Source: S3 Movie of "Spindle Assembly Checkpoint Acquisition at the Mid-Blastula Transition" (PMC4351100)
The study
The authors ask how the spindle assembly checkpoint, which in somatic cells delays mitosis when chromosomes are not attached to spindle microtubules, is controlled in early zebrafish embryos. They image live and fixed embryos around the mid-blastula transition (about 3 hours post fertilization, HPF).

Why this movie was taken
It is the drug-treated half of a basic comparison with an untreated embryo. A Tuebingen long fin embryo was injected at the 1-cell stage with Alexa 647-Histone H1 (chromatin marker) and PCNA-GFP protein, and treated from 2 HPF with nocodazole, which disrupts microtubules. Only the Histone H1 channel is shown, in greyscale, as a single panel; PCNA-GFP is in a separate movie. Embryos in this experiment were imaged at about 2.5-3 HPF, one frame per minute, 20x objective, as maximum projections of 10 planes 10 µm apart. The printed clock runs from -00:18 to 00:21, read as hours:minutes; its zero is not explained. No scale bar.

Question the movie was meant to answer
How do chromatin appearance and the timing of mitosis behave in a cleavage-stage embryo when microtubules are disrupted?

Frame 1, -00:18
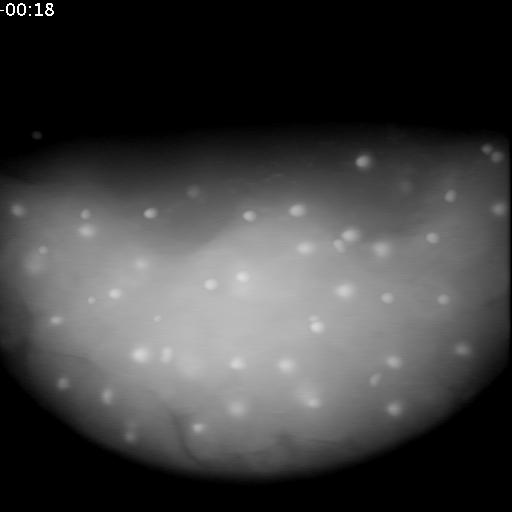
The blastoderm of this embryo is a mound of blastomeres on the yolk, still running on maternal supplies. In untreated zebrafish at this stage, cells alternate rapidly between S phase and M phase, roughly every 15 minutes and nearly in step, with almost no gap phases. Each mitosis normally condenses the chromosomes, aligns them on a microtubule spindle and separates them. Nocodazole removes the microtubules, so chromosomes cannot attach properly. A somatic cell would answer by holding CDK1-cyclin B active and staying condensed; the movie tests whether these cells also wait, or leave mitosis on schedule without segregating.

Now most of the chromatin sits in compact, rounded, smooth-edged bodies, with no clear metaphase plates or separating anaphase sets. Most are probably interphase nuclei, because in the paired PCNA-GFP movie of this embryo many of the same bodies already hold PCNA, which enters nuclei only when they have an envelope. Histone H1 alone could not distinguish them from tightly clumped, unaligned chromosomes. The nuclei differ in size, and a few have a much smaller body alone or beside them. These may be micronuclei or unequal chromatin masses from an earlier failed division under the drug, but depth and overlap in the projection could also contribute. The haze between nuclei is probably mostly unincorporated Histone H1 in cytoplasm, plus out-of-focus light.

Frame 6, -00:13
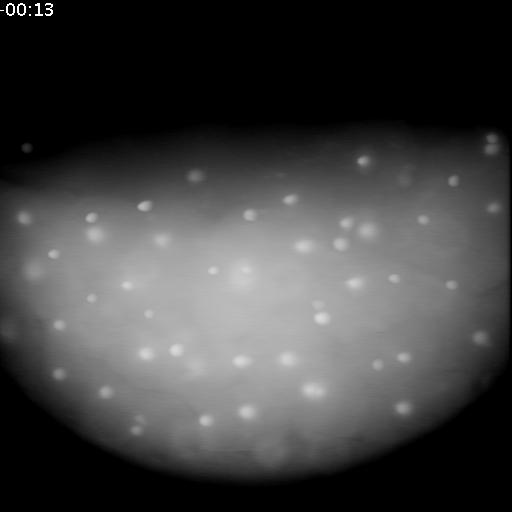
Neighbouring blastomeres seem to be at different points of the cycle. Several nuclei toward the centre and on one flank become smaller and more sharply edged, mostly in the last two or three minutes. This is what early chromosome condensation would look like, so these cells are probably entering mitosis. Elsewhere, mainly on the opposite flank, several bodies that began small or elongated grow or round up, as nuclei do when they import protein and decondense their chromatin after mitosis.

In one close pair, the lower body swells and rounds while its partner shrinks, so a uniform loss of focus cannot explain both, although tilt or depth differences could contribute. Untreated embryos at this stage often divide in waves across the blastoderm, and staggered timing could give this pattern.

No chromatin body forms a plate or separates into two daughter sets. The shrinking nuclei therefore offer the test: they will either stay compact, as a checkpoint arrest predicts, or swell again without segregating.

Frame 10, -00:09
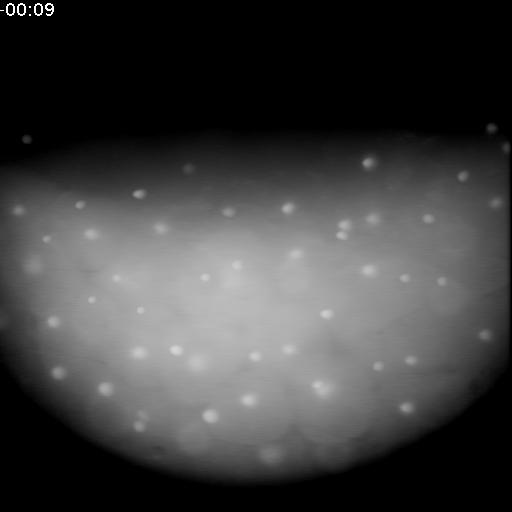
More of the blastoderm now appears to be compacting its chromatin, so condensation is probably spreading through the cells in a staggered wave. Over these four minutes many nuclei in the centre and on both flanks shrink gradually, several to small dots, whereas a few near the lower margin stay large or even enlarge. That contrast argues against a simple loss of focus, although depth probably contributes where bodies also dim.

The condensing chromatin forms rounded clumps, with no clear plate and no convincing separation of sister sets. This is what condensed chromosomes should do without spindle microtubules to align or pull them apart. One neighbouring pair ends closer together rather than farther apart, the opposite of anaphase, though drift in the projection could cause this.

Some central bodies were already compact at -00:13 and remain so. Four minutes is within an ordinary cleavage-stage mitosis, so this is not yet evidence of a checkpoint delay; the timing of decondensation will decide.

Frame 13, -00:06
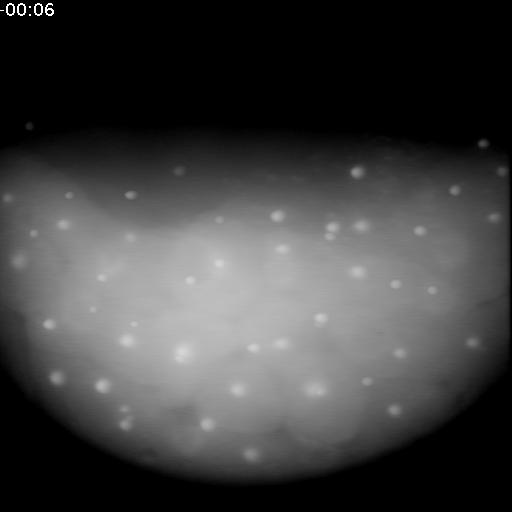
Most blastomeres still hold their chromatin as compact, rounded masses, and some near the lower margin that lagged at -00:09 are now tighter, so condensation is still reaching the later cells. The paired PCNA-GFP movie agrees. PCNA, which disperses from the nucleus when the envelope opens in mitosis, is now missing from most masses and persists mainly in late ones toward the lower left. No mass forms a plate or splits into two sets, as expected if the chromosomes lack working spindle fibres. Nor is there a clear wave of swelling. The earliest cells have been without nuclear PCNA for about 9 minutes, close to the roughly 8 minutes of mitosis in the untreated embryo, so a checkpoint delay remains untested.

Two masses in the lower centre close steadily until they overlap. They are probably cells at different depths sliding past each other, because the compact one is still losing PCNA after the blurred one had already lost it. The cytoplasmic haze also becomes notched along the upper side, probably as blastomeres shift or change shape, which does not require a spindle.

The smallest central dots fade a little as they shrink. Since they also lack PCNA, mitotic condensation explains the shrinkage, and depth may add to the fading.

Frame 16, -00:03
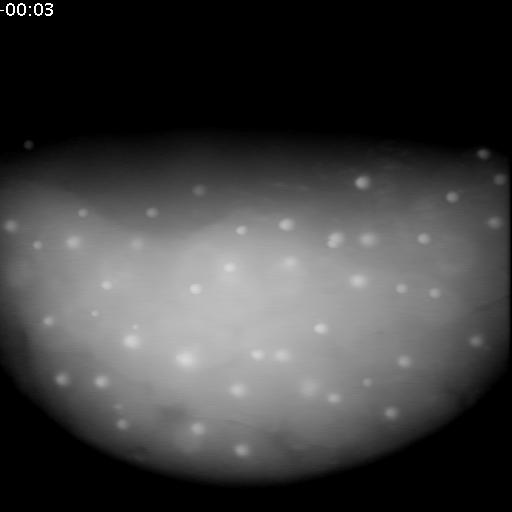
The first blastomeres are leaving mitosis. On the upper-left side, near the centre and on the right flank, several small masses become slightly larger, rounder or brighter, and in the paired PCNA-GFP movie about half of the bodies that can be followed take PCNA back up, as re-forming nuclear envelopes allow. They re-form after about 10 to 12 minutes without PCNA, and no cell visibly aligns or segregates its chromosomes first. That is exit without a spindle, not a sustained arrest.

The cells toward the lower left run later. Their chromatin shrinks or dims just as they lose PCNA, so they are entering mitosis while the first group leaves it, although that flank also moves and depth may contribute. One mass at the left edge spreads and fades almost completely while it lacks PCNA. Mitosis may have made it faint, but it was already blurred, so sinking out of focus probably helped.

In the lower centre the two overlapping masses become a single outline at -00:04, and one side begins to bulge again by -00:03. Given their earlier approach, these are probably cells passing at different depths, not sister chromosomes in anaphase.

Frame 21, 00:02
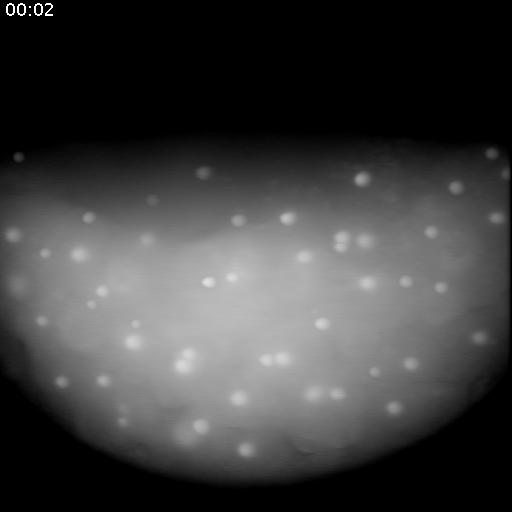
Most blastomeres are now rebuilding interphase nuclei, and this is the clearest shared step so far. Of 35 bodies that can be followed, 27 grow over these five minutes and only one shrinks, by about a tenth in diameter on average, although the embryo shifts little overall. Defocus is unlikely to explain it, because nearly all of them also take PCNA back up in the paired PCNA-GFP movie, as re-forming envelopes import protein. No plate or anaphase appears beforehand, so the cells have condensed and decondensed their chromatin without dividing it.

In the right-flank pair, the smaller body grows as the two become distinct, suggesting separate nuclei or a micronucleus enlarging rather than sister chromosomes being pulled apart. In the lower centre, one mass resolves into two, but the smaller body swings around the larger and regains PCNA later, which fits separate cells out of step better than segregation. One central body becomes brighter and sharper in the last minute as it loses PCNA, so it is condensing for its next mitosis while others are still decondensing.

These cells left mitosis without a prolonged checkpoint arrest. They lacked PCNA for about 10 minutes, against about 8 in the untreated embryo, so a delay of a minute or two cannot be excluded.

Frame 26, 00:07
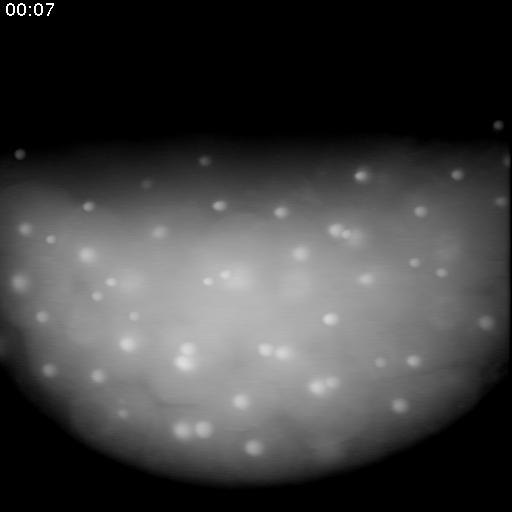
The leading blastomeres enter another mitosis. Two small bodies at the upper left and the two near the centre shrink gradually over these five minutes, as do several on the right flank, and these cells lose PCNA in the paired PCNA-GFP movie at about the same time. They are therefore recondensing chromatin, not simply changing depth. On the right flank this comes about 18 minutes after the previous loss of PCNA, so the cleavage cycle is running at nearly normal speed although no cell has divided its chromosomes. A close neighbour of one upper-left body still grows slightly, and lower nuclei are still gaining PCNA, so the step spreads as a staggered wave.

Two blurred masses, at the left edge and low in the embryo, steadily sharpen and brighten while they gain PCNA. They are late nuclei re-forming and growing, although movement into better focus probably helps.

No body forms a plate or visibly splits, and the number of chromatin masses is roughly unchanged, consistent with failed segregation without working microtubules. In the upper-right group, the smaller body slides around its partner, which fits cell or nuclear movement better than anaphase.

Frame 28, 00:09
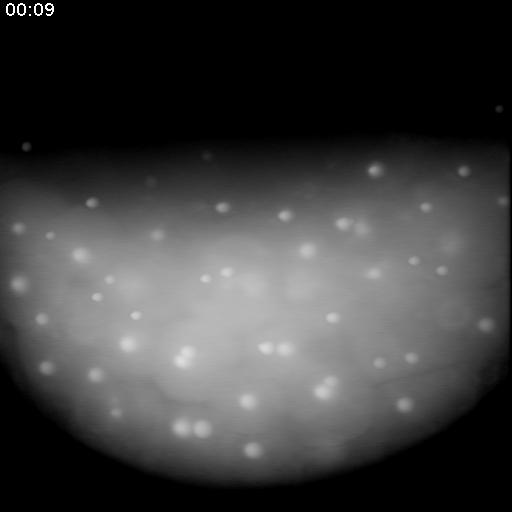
The second mitotic wave keeps moving through the embryo, although two minutes are too short for Histone H1 to show it clearly. Most blastomeres keep rounded chromatin bodies of about the same size, with no plate and no visible segregation. The small changes go in opposite directions because neighbours are at different points of the cycle: in the paired PCNA-GFP movie, most upper and central bodies lack PCNA while lower ones hold it strongly.

A larger nucleus right of centre shrinks and dims after losing PCNA, so it is in mitosis. On the left, one small body brightens and tightens as its PCNA disappears, which is condensation. In the central pair, one body enlarges slightly and moves away from its still-compact neighbour, perhaps the start of decondensation. The bodies dimming along the upper edge are faint from the start and may simply be moving out of focus.

In the upper-right group, the small body becomes indistinguishable from its larger partner within a minute. Overlap is likelier than chromatin fusion, since other close pairs also shift and tilt around each other. That motion probably reflects cells or nuclei jostling, without spindle forces.

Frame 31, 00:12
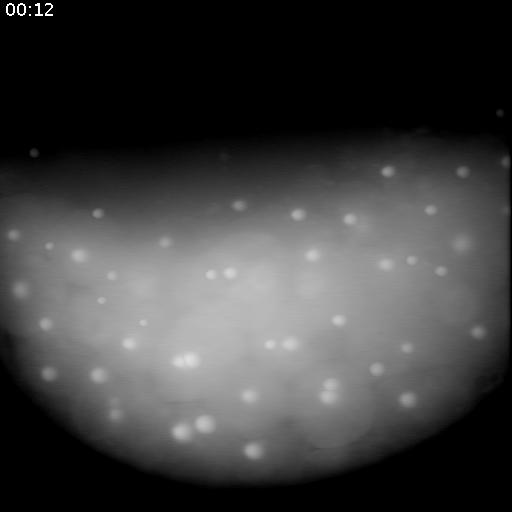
Blastomeres are at opposite ends of the second mitosis. The two bodies near the centre become slightly larger and brighter and regain PCNA in the paired PCNA-GFP movie, so they are decondensing into nuclei again. Three small bodies on the left shrink or fade, and two larger neighbours there lose PCNA, as cells do in mitosis. The upper-left flank also sinks toward the yolk and upper-central nuclei slide sideways, so tilt adds to these changes.

Most chromatin bodies stay rounded, without a plate or visible segregation, and their number has not clearly risen over 30 minutes. The central cells have now re-formed nuclei twice in that time, so their cell-cycle clock has kept running while segregation failed.

In the lower-right group, the smaller body comes to match its partner as they tilt around each other. Both hold PCNA, so they are interphase nuclei changing depth or position, not chromosomes in anaphase. A smooth, curved outline emerges below that pair, probably the edge of a large, rounded blastomere. Whether it contains both bodies, as failed cytokinesis could produce, is unclear.

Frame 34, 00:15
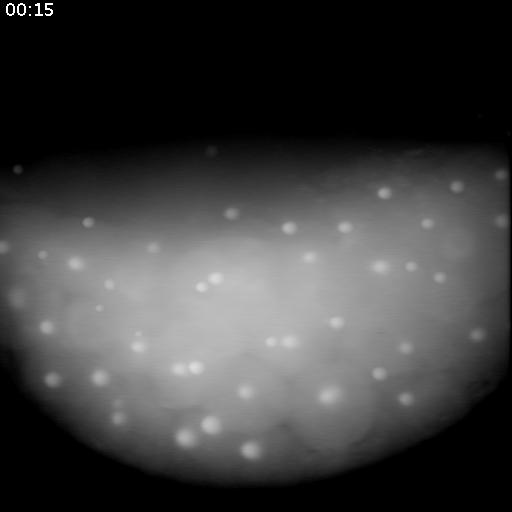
The leading blastomeres are completing their second mitosis while the late ones enter it. About a third of the bodies that can be followed grow slightly, and in the paired PCNA-GFP movie upper and right-flank bodies regain PCNA as several lower and left ones lose it. No plate forms and no sister sets move apart, so these cells again leave mitosis without segregating. This step is hard to see in Histone H1 alone, because a rounded body could be either an interphase nucleus or clumped chromosomes.

Movement is also prominent. Nuclei along the upper side drift together toward the mound's middle, fastest in the first two minutes, while lower ones move less, so the embryo is probably tilting or the blastomeres are settling. A blurred mass at the left edge spreads and fades as it loses PCNA, so mitosis is part of the cause; one on the right flank also fades, perhaps by sinking out of focus.

The lower-right pair becomes one mass within two minutes, probably by overlap, since one body loses PCNA while the other keeps it. The rounded outline below it persists, supporting a real cell boundary. Meanwhile a central pair tilts and closes, and another low pair separates slightly without forming matching sets, more like jostling than anaphase.

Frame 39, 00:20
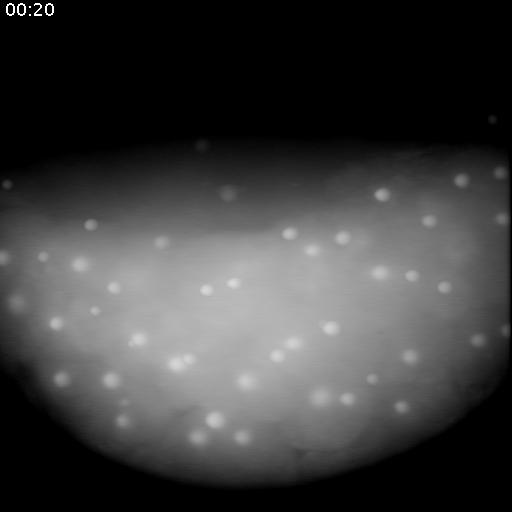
Many blastomeres are enlarging interphase nuclei after their second mitosis. About half of the bodies that can be followed grow modestly over these five minutes, on the left, near the centre and on the right flank, and most bodies gain PCNA in the paired PCNA-GFP movie, so this is decondensation and protein import rather than a change of focus. Some bodies at the lower margin shrink and dim as they lose PCNA, so they are the late cells now entering mitosis. No plate appears, and the cells leaving mitosis have not been arrested.

The lower-right mass stretches and resolves within two minutes into one blurred and one compact body, which then hold their spacing. Because two bodies were there before they merged and they lose and regain PCNA at different times, this favours overlap over the fusion left possible at 00:15 and does not suggest anaphase. The central pair also separates, mostly by 00:18, but was already two bodies, so jostling without a spindle is likelier than segregation.

On the left, a tiny body beside a nucleus disappears and one reappears on another side. The tiny body and the nucleus take up PCNA together, so both have envelopes, as a nucleus and its micronucleus in one cell would.

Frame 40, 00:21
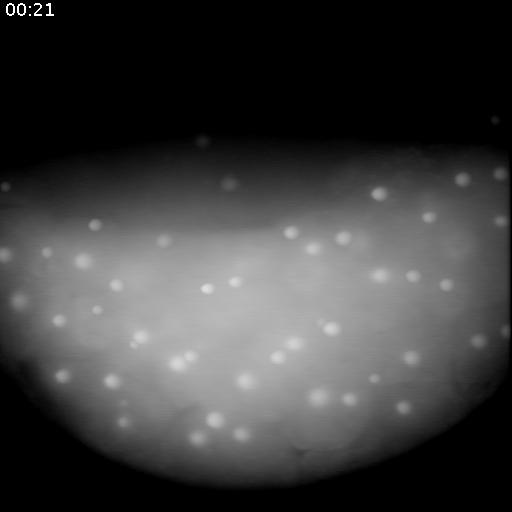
The blastomeres make no visible cell-cycle step in this last minute. Chromatin bodies stay rounded, with no plate or sister sets separating, and the modest swelling noted at 00:20 does not clearly continue. Nuclei on the left flank drift together slightly toward the middle of the mound, so tilt or cell settling probably still accounts for most of the motion.

The small body beside a left-flank nucleus stands slightly farther from it, and a faint one shows beside a nucleus right of centre. Both small bodies hold PCNA in the paired PCNA-GFP movie, so each is enclosed by its own envelope. With their very unequal sizes, this fits micronuclei, which can form when unattached chromosomes are enclosed separately, better than anaphase, though neither is seen forming and a small nucleus of a neighbouring cell could look similar.

Over 39 minutes, the absence of visible segregation fits microtubule loss. Histone H1 alone shows the cycles only as small changes in nuclear size, but PCNA shows two rounds of mitotic entry, with a cycle of about 20 minutes, close to the roughly 23 minutes in the untreated embryo. These cells keep cycling instead of arresting.

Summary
Cleavage-stage blastomeres run on maternal supplies and alternate between S phase and mitosis, with microtubules separating the chromosomes each time. Nocodazole removes that machinery. Histone H1 shows about 50 rounded chromatin bodies at -00:18 and a similar number at 00:21, whereas bodies in the untreated embryo rise by more than half across one division. No plate or anaphase set is visible, so segregation very probably fails throughout.

The chromatin nevertheless keeps cycling. Bodies shrink by about 15% as the cells enter mitosis, in a staggered wave from -00:15 to -00:05, and most grow again by 00:02. A second, more spread-out wave of condensation follows from 00:03 to the end, and many cells have re-formed nuclei again by 00:20. In the paired PCNA-GFP movie of the same embryo, nuclear PCNA disappears and returns along with these size changes. Tilt, depth and jostling nuclei add to them, and explain pairs that merge and separate.

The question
Microtubule loss stops chromosome segregation but does not stop the cell cycle. Chromatin condenses into unaligned, rounded masses, decondenses without separating and condenses again. Histone H1 alone shows this weakly, because a rounded body can be a nucleus or clumped chromosomes; PCNA settles which.

Nuclei lack PCNA for about 10 minutes at each mitosis, against about 8 in the untreated embryo, and the time from one mitotic entry to the next is about 20 minutes against about 23. There is thus no sustained checkpoint arrest. A lengthening of mitosis by a minute or two is possible, but one embryo of each kind cannot establish it. This agrees with other work, in which nocodazole arrests zebrafish embryos in metaphase only after the mid-blastula transition (PMC7290841).

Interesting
1. Chromatin bodies differ greatly in size, and tiny ones lie beside larger ones (-00:18, 00:21). Two tiny bodies at 00:21 hold PCNA, one of them having gained it together with its larger neighbour, so they have envelopes. They are probably micronuclei formed when scattered chromosomes are enclosed separately, possibly beside polyploid nuclei. I am moderately sure. Lamin staining and DNA content measured in thin confocal sections would test this.

2. Close pairs circle, overlap and separate, and a smooth, rounded cell outline lies below one pair at 00:12. Some pairs may share a cell that failed cytokinesis. However, the lower-centre and lower-right pairs lose and regain PCNA at different times, which argues for separate cells in those cases. Confidence is moderate. A membrane marker would show shared cells, and an actin inhibitor would test what moves them.

3. Mitosis sweeps the embryo in the same order both times, with right-flank and central cells early and lower-left cells late, and the second wave is more spread out (about 18 minutes against 10). The untreated embryo also spreads its second wave, so approaching the mid-blastula transition is a likelier cause than microtubule loss. Confidence is moderate. Tracking PCNA in 3D in several embryos, with and without nocodazole, would test it.

